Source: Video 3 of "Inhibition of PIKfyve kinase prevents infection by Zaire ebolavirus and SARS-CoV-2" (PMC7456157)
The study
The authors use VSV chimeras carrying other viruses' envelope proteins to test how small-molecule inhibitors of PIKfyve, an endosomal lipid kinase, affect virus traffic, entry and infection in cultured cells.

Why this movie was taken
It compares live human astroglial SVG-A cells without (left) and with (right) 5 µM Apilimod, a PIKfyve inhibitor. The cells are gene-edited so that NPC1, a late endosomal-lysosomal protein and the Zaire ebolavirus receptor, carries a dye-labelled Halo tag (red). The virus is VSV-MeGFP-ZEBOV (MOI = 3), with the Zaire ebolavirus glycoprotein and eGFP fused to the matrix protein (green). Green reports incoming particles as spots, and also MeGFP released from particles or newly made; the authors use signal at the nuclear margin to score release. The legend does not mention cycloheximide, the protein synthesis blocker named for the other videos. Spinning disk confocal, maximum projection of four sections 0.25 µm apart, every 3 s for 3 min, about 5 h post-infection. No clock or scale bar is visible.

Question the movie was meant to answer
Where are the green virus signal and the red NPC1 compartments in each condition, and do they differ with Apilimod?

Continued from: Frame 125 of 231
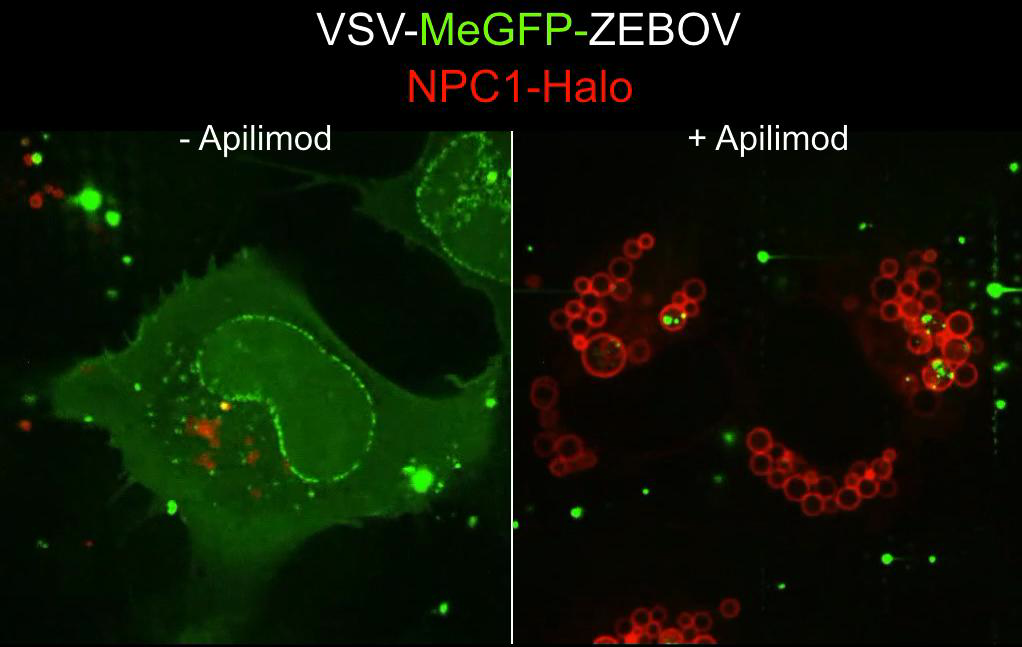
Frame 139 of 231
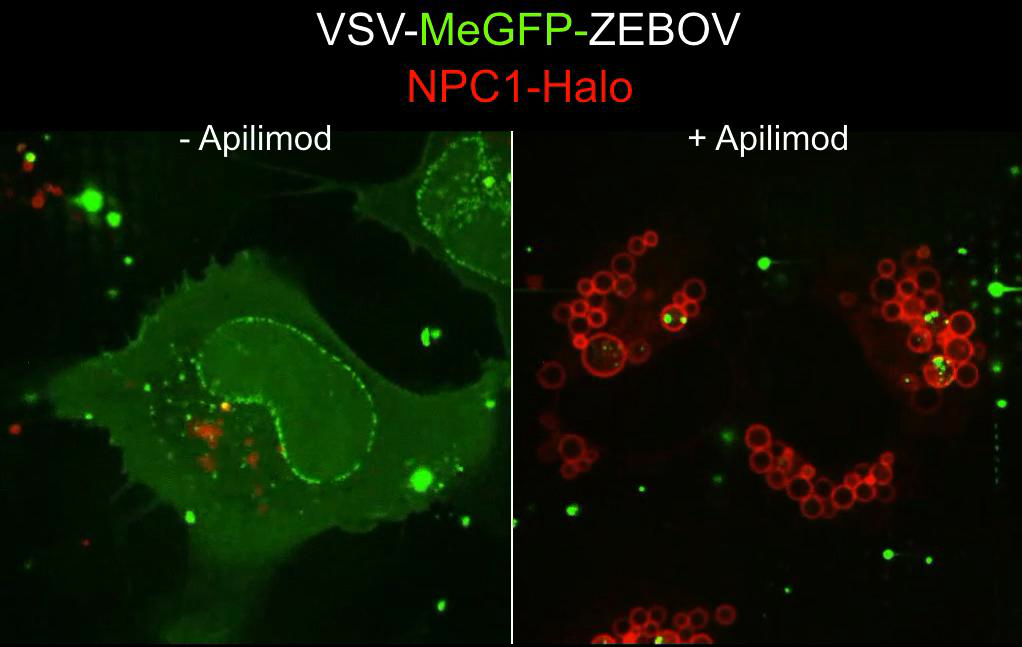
This is the replay of frames 45 to 59, so the vacuole movement and membrane-side spot seen here are the earlier ones. In the Apilimod-treated cells, the doubled NPC1 outline near the separate small group is one vacuole caught moving between projected sections: it travels about its own diameter in some 9 s and reappears as a single ring of unchanged size. Movement, rather than fusion or defocus, accounts for it.

In the bright vacuole, the MeGFP spot at the NPC1 boundary stays while the middle of the row empties, leaving it apart from the larger clump opposite. It may be bound or caught at the membrane, yet it neither spreads nor vanishes. MeGFP returns to the small compartment beside the largest vacuole, is lost and shows faintly again. MeGFP is also present in a vacuole cluster at the edge of the field, so retention is probably not peculiar to one cell. No nuclear margin lights up.

The untreated cell's fold flattens, and its body carrying both MeGFP and NPC1 stays compact in the nuclear indentation. Virus clumps appear and vanish in the neighbouring gap, as expected for unconfined extracellular material.

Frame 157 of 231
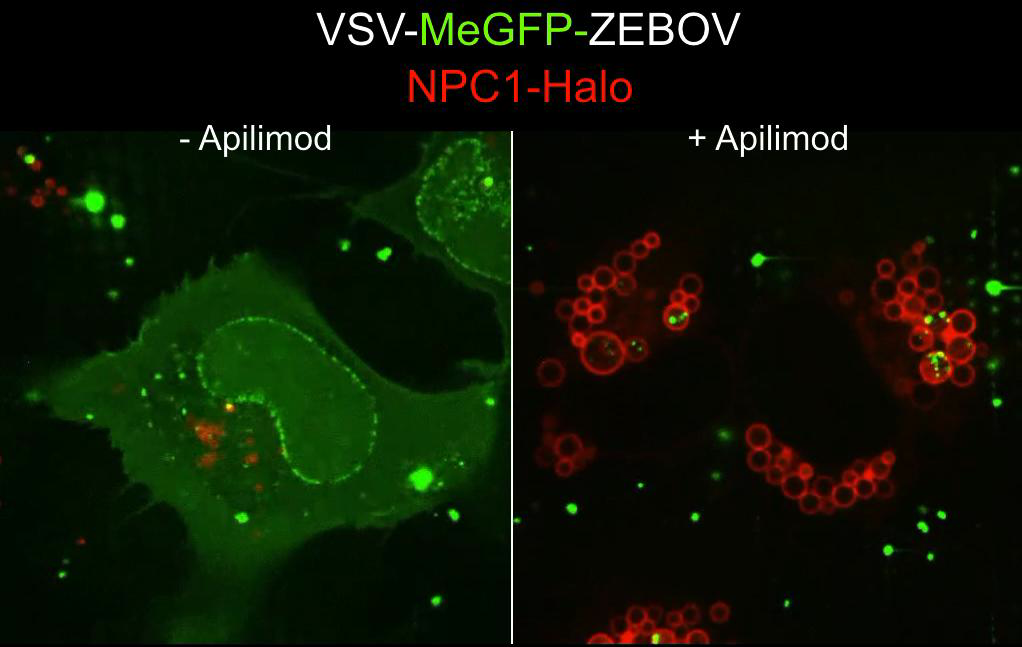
Virus redistributes inside sealed vacuoles exactly as it did between frames 59 and 77, because these are the same images. In the bright vacuole, the two MeGFP clumps draw slightly closer, so the spot lingering at the NPC1 boundary was probably not firmly bound, though tilting of the group could look the same. In the crowded cluster, clumped spots spread through one lumen. Several spots show in the small compartment beside the largest vacuole while the largest looks nearly empty; the two keep separate outlines. No nuclear margin lights up.

In the untreated cell, a two-lobed clump tumbles and travels along the lower part of the cell, as expected for loosely attached extracellular virus. The compact body carrying MeGFP and NPC1 stays in the nuclear indentation.

Since the second pass repeats the first, spots returning to the same vacuoles, MeGFP at the membrane and ruffling have each been observed in one sequence only. The contrast in release rests on that sequence of about two minutes and a few cells.

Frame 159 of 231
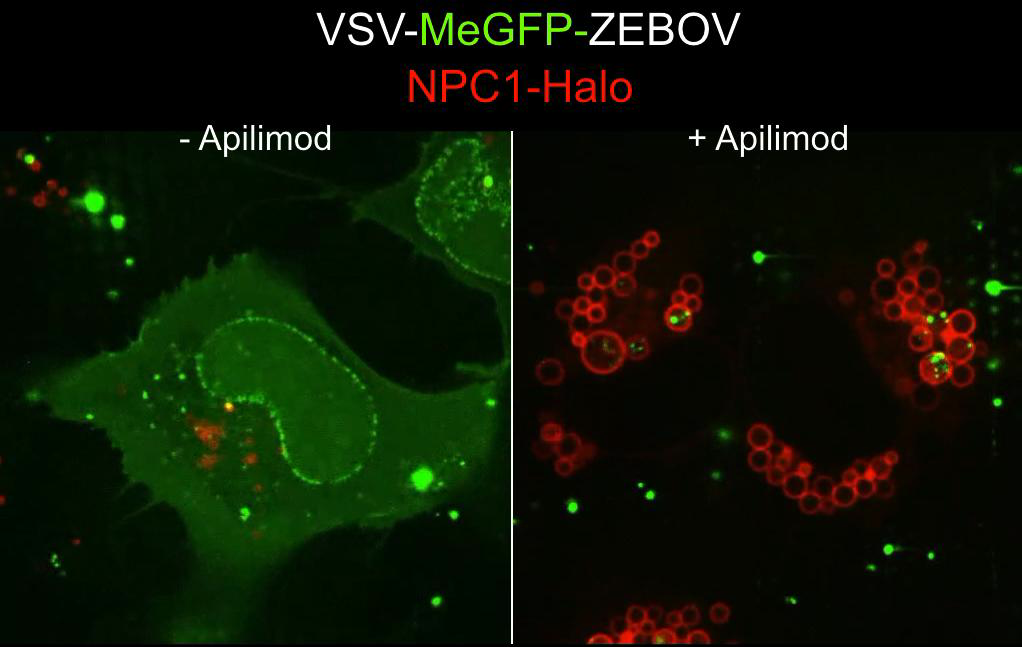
The virus in the Apilimod-treated cells stays inside its vacuoles while unconfined virus outside the cells moves freely. MeGFP clumps in the cell-free spaces vanish or change place in a single step of about 3 s, yet spots in the largest vacuole, its small neighbour and the bright vacuole only rearrange within their NPC1 outlines. No nuclear margin lights up, so matrix protein release remains undetected.

In the untreated cell, MeGFP still marks the nuclear margin, and the body shared with NPC1 stays in the nuclear indentation. The thin fold facing its neighbour straightens.

The NPC1 ring sharpening in the small vacuole group and the vanishing clumps are those seen at frame 79, in the same images, so this adds no independent evidence.

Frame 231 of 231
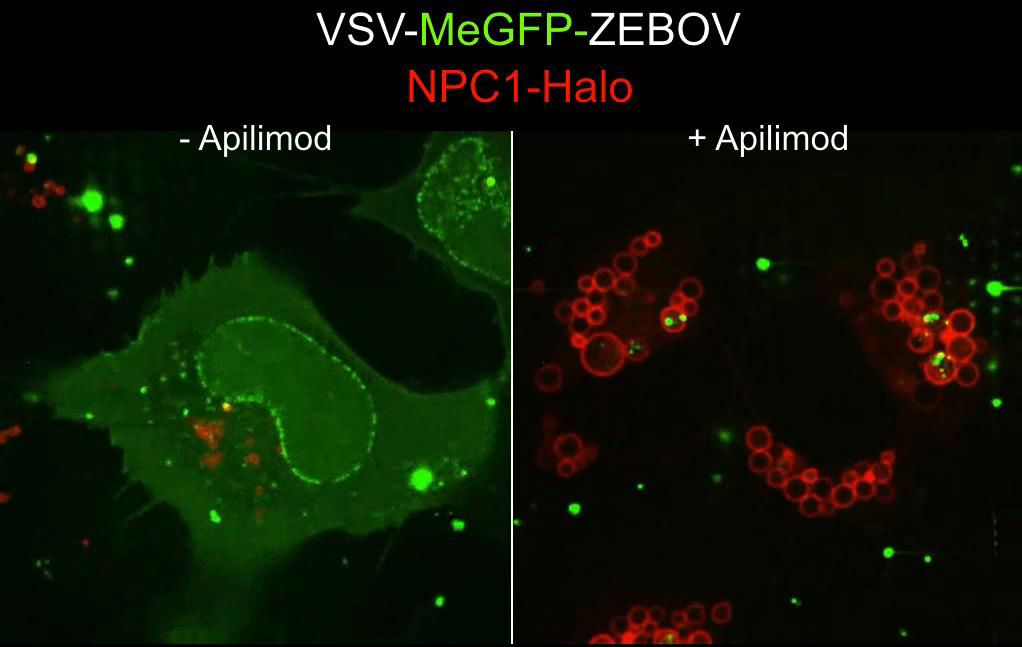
In the Apilimod-treated cells, the virus ends the movie still held inside swollen NPC1 vacuoles. The largest vacuole shows only a few faint MeGFP spots, its small neighbour still holds several, and the bright vacuole has two clumps, one at the NPC1 boundary. No cytosol or nuclear margin lights up. The recording began a third pass just after frame 159, and this last image is the one shown at frames 69 and 149, so it adds no independent evidence and is not the latest moment recorded.

In the untreated cell, MeGFP still marks the nuclear margin, and the compact body shared with NPC1 remains in the indentation.

Taken together, virus reaches compartments whose membranes carry its receptor in both conditions, but MeGFP release is detectable only without Apilimod. Absent NPC1 is therefore an unlikely cause. Faulty glycoprotein trimming, altered lumen chemistry or failed fusion remain possible, and this movie cannot separate them. New viral synthesis in the untreated cells probably amplifies the contrast.

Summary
Ebola glycoprotein carries particles into endosomes, where, from other work, cathepsins trim it so it can bind NPC1 and drive fusion, freeing matrix protein (PMC7034923). The movie is one sequence of 40 images, each held for two frames, shown twice and then most of a third time; it restarts at frames 81 and 161. At 3 s per image a pass lasts about 2 min, not the stated 3, with frame 29 near 42 s and frame 59 near 87 s.

In untreated cells, MeGFP had already filled the cytoplasm and lined the nuclear margin at the start, about 5 h post-infection, and stayed there, dimming modestly within the pass as bleaching would. NPC1 marked small compartments beside the nucleus. In Apilimod-treated cells, NPC1 outlined swollen vacuoles throughout, probably because organelles lacking PI(3,5)P2 cannot shed membrane and fluid normally. The largest kept its size. Inside several vacuoles, MeGFP spots regrouped and passed in and out of view, with no detectable escape.

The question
The conditions differ clearly in location. Untreated cells show MeGFP in the cytosol and at the nuclear margin, with NPC1 in small perinuclear compartments and only occasional overlap. Apilimod-treated cells show MeGFP spots inside enlarged NPC1 vacuoles, with neither cytosolic nor nuclear-margin signal above the cell-free background. Frames 1 and 59 show this best; later passes add nothing independent.

The movie only partly explains why. Some virus reaches NPC1 compartments, whereas an earlier study in fixed cells 90 min after uptake found that apilimod reduced delivery there without detectably changing cathepsin B and L activity (PMC5402990); delay rather than absolute block could reconcile them. Trimming, receptor binding or fusion could fail, and apilimod makes lysosomes more acidic in other cells (PMC9242644). The study's companion videos, with synthesis blocked, help. VSV carrying its own glycoprotein still gives nuclear-margin MeGFP with Apilimod, so released matrix protein can reach the nucleus in treated cells. The Ebola chimera gives a nuclear margin but only faint diffuse MeGFP in untreated cells, which supports new synthesis as the source of much of the diffuse signal here.

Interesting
1. Virus is concentrated in a few vacuoles while most neighbours look empty (frames 1, 59). Clumped uptake, or little mixing between vacuoles without PIKfyve, could explain this. The unevenness is fairly certain, the cause is not. Two differently labelled virus batches added in sequence, imaged through the full cell depth, would test mixing.

2. In the untreated cell, one body keeps MeGFP and NPC1 together while moving about three of its own widths into the nuclear indentation, mostly between frames 17 and 45. It could hold unfused virus or material being degraded. Shared cargo is likely, its state unknown. Labelling the viral membrane and core separately, with a protease-activity probe, would distinguish these.

3. One swollen vacuole moves slightly more than its own diameter in about 9 s (frames 43 to 49), then shows a faint NPC1 strand behind it. The move is clear; motor transport and a membrane tether are guesses. Brief microtubule disruption with a membrane dye would test them. MeGFP spots beside the untreated nucleus rise from about 20 to 30 by frame 29 and later fall back, which a focus change could explain.

